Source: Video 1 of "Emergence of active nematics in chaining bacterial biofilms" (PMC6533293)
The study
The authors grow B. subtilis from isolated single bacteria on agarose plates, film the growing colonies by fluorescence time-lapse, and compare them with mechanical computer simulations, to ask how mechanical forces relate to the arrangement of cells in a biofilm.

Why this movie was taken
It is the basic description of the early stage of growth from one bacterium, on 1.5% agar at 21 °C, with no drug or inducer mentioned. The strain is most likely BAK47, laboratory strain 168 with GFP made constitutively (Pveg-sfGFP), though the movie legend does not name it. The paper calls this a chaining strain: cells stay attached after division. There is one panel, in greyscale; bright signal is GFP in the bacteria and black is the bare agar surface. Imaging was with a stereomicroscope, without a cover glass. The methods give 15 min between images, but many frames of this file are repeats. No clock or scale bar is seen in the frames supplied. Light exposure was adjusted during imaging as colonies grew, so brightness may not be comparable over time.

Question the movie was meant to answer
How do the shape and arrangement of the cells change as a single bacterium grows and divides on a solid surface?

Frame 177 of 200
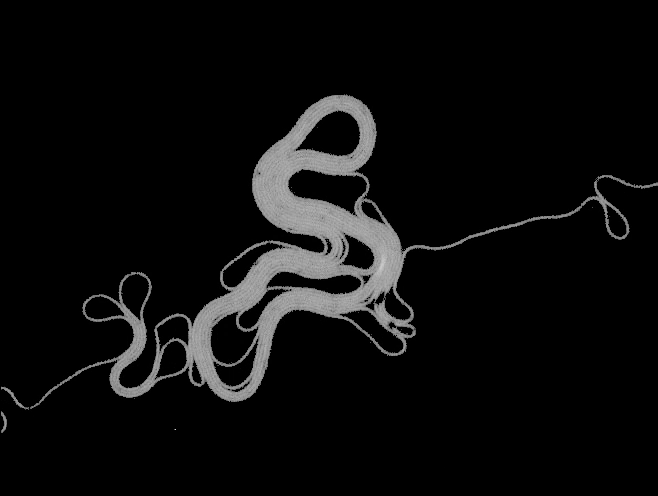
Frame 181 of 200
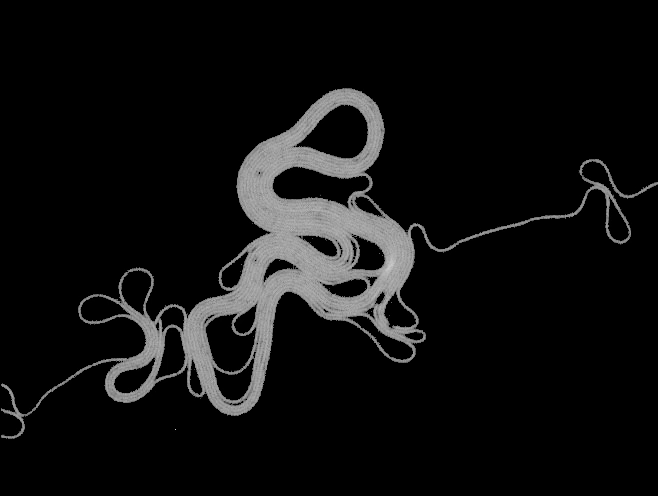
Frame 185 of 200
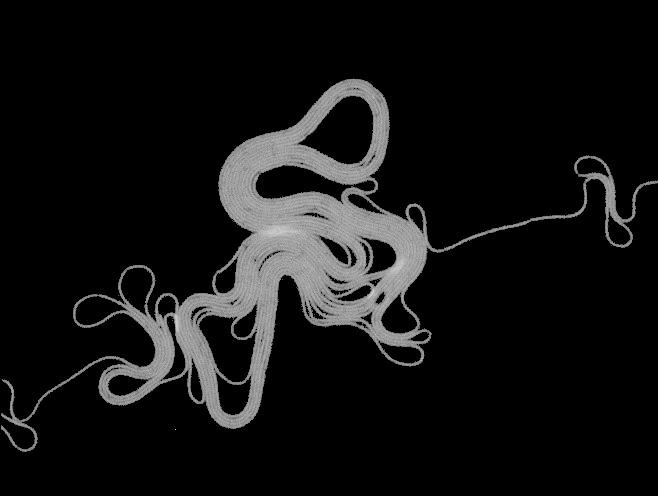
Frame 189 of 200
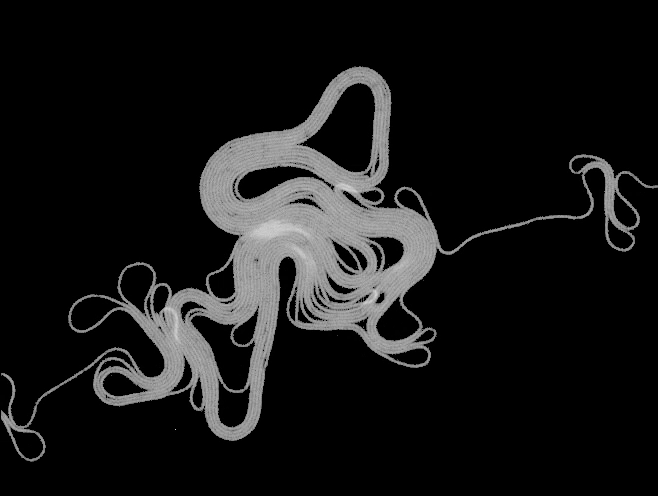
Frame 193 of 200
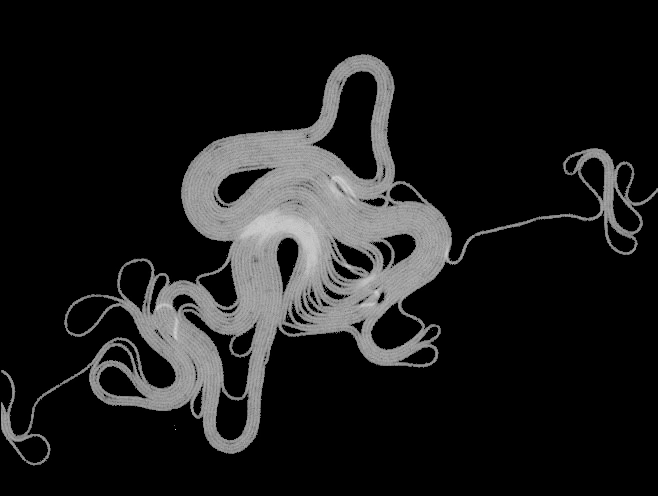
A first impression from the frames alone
Two similarly bent bundles fare differently: the blocked one brightens, the one facing free agar does not. Seen: both regions are many-strand bundles wrapped round a pocket, like the head of a comet-shaped (+1/2) nematic defect. The arch, whose crown pushes into another bundle, gains a bright crescent (185) that becomes a broad band (193-197). The upper bend, whose crown faces bare agar, keeps ordinary brightness and moves outward. Both are in the same exposure, so they act as an internal comparison. Inference: blocked outward motion, more than curvature or a defect-like shape alone, decides where chains leave the single layer. Established: growing rod colonies become multilayered when in-plane compression is high enough.

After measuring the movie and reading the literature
One colliding bacterial fold brightens; most free ones do not
In one growing bacterial colony the one measured fold pushing into its neighbours brightened as if two layers thick and three of four folds facing bare agar did not, but the fourth free-facing fold brightened first, so being blocked is not shown to decide where layers form.

The tests that would settle this claim, height maps and matched bends in many colonies, cannot be run on this material, and one internal test went against it. What follows rests on one colony and five bends.

A growing chain of B. subtilis folds into many-strand bundles. The first reader saw a fold pressed against another bundle brighten while one bulging onto bare agar did not, and inferred that blocked motion decides where chains leave the single layer.

The brightening is real. Only every fourth frame is new, nothing saturates and ordinary bundle brightness is steady. The arch's crown-line maximum rises from 168 to 200 over five images; the free left bend stays at 166-169 over seven. The colony supplies a ruler: a thin loop lying over a bundle gives 197, the arch band 196, the bundle beside it 147. Two layers is the simplest reading, though height is untested. The crescent begins on the contact with the bundle above, in the image where a gap ahead of the arch has closed, and then spreads. Broad bright areas lie deep inside the colony, a median 76 px from open agar at the end against 23 px for all cells.

The cause is less secure. The one obstructed bend brightened, but so did one of four free-facing bends, and it did so first: the right bend at frame 177, two images before the arch, fading by 189. Broken chain ends lie beside it, which may or may not be why. The arch is not halted; both folds advance about 18 px per image. Nor are they equally bent: at onset the arch's inner radius is 7 px, the free bend's 12-15. It also has more than twice the depth of cells ahead. Contact, sharpness and depth change together.

By eye, all three chaining movies opened have brighter interior than outer folds, but bends cannot be matched there. The authors' simulation lifts in the middle. The non-chaining colony also brightens inside, so chaining is not required.

The source paper prints the band without comment in Fig. 3a, the same colony rotated, and already proposes that colliding, inward-moving bent chains build up stress and lift. Grant et al. saw second layers start where E. coli colonies collide; Han et al. describe layers at comet-shaped defects.

What is left as new is a clear early time-course of a known kind of event. That obstruction outranks curvature or depth is not established.

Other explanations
Sharper curvature: arch inner radius 7 px at onset against 12-15 px. Against: the first crescent is far from the inner edge and the band keeps spreading at radius 9-12. Contributes with probability 0.35.
Depth, i.e. more cells to push: 76 px or more of continuous cells ahead of the arch (the measure is capped at 94) against 35-37 px at the free bend. Not separable from contact; probability 0.4 that it is the real variable (overlaps the best explanation).
Local flaw, broken or twisted chain: plausible for the right bend, beside which ragged chain ends lie at 173-181 (cause untested); 0.1 for the arch.
Exposure, saturation or focus artefact: 0.03.
Brighter cells or tighter packing without stacking: 0.1; the step equals known crossings, but no height was measured.

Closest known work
Nearest: PMC6533293 (source, opened): same colony printed in Fig. 3a, same collision-stress-lift mechanism. Left as new: only the bend-by-bend time-course in an early colony.
PMC4208374 (Grant 2014, opened at passages): second layer of E. coli first near the centre, and at the collision site when colonies collide. Differs in species, agarose overlay, unchained cells.
PMC11754464 (Han 2025, opened at passages): Myxococcus +1/2 defects gather cells and promote layers; cells at the front are proposed to block followers. Differs: motile cells. It cites Copenhagen 2021, which I did not open.
PMC4403855 (opened at passages): B. subtilis edge bundles are one cell layer thick and fold under growth compression; no stacking comparison in the passages read.
PMC6411370, PMC12106844, PMC5856753, PMC8963879: openings only, in search results.

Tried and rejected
Exposure, saturation and repeated frames: rejected as causes. 'Blocked' as meaning stopped: rejected. 'Similarly bent': rejected at onset. 'Free-facing bends do not brighten' as a rule: broken in 1 of 4. A first measuring script stopped on an error and was replaced by a check. Bend-by-bend measurement in Movies 2-4 was not done, because bends there are not cleanly single-layered or resolved. Area growth slowing with stacking: image-to-image ratio falls only from about 1.20 to 1.17 and the colony leaves the field, so no conclusion.

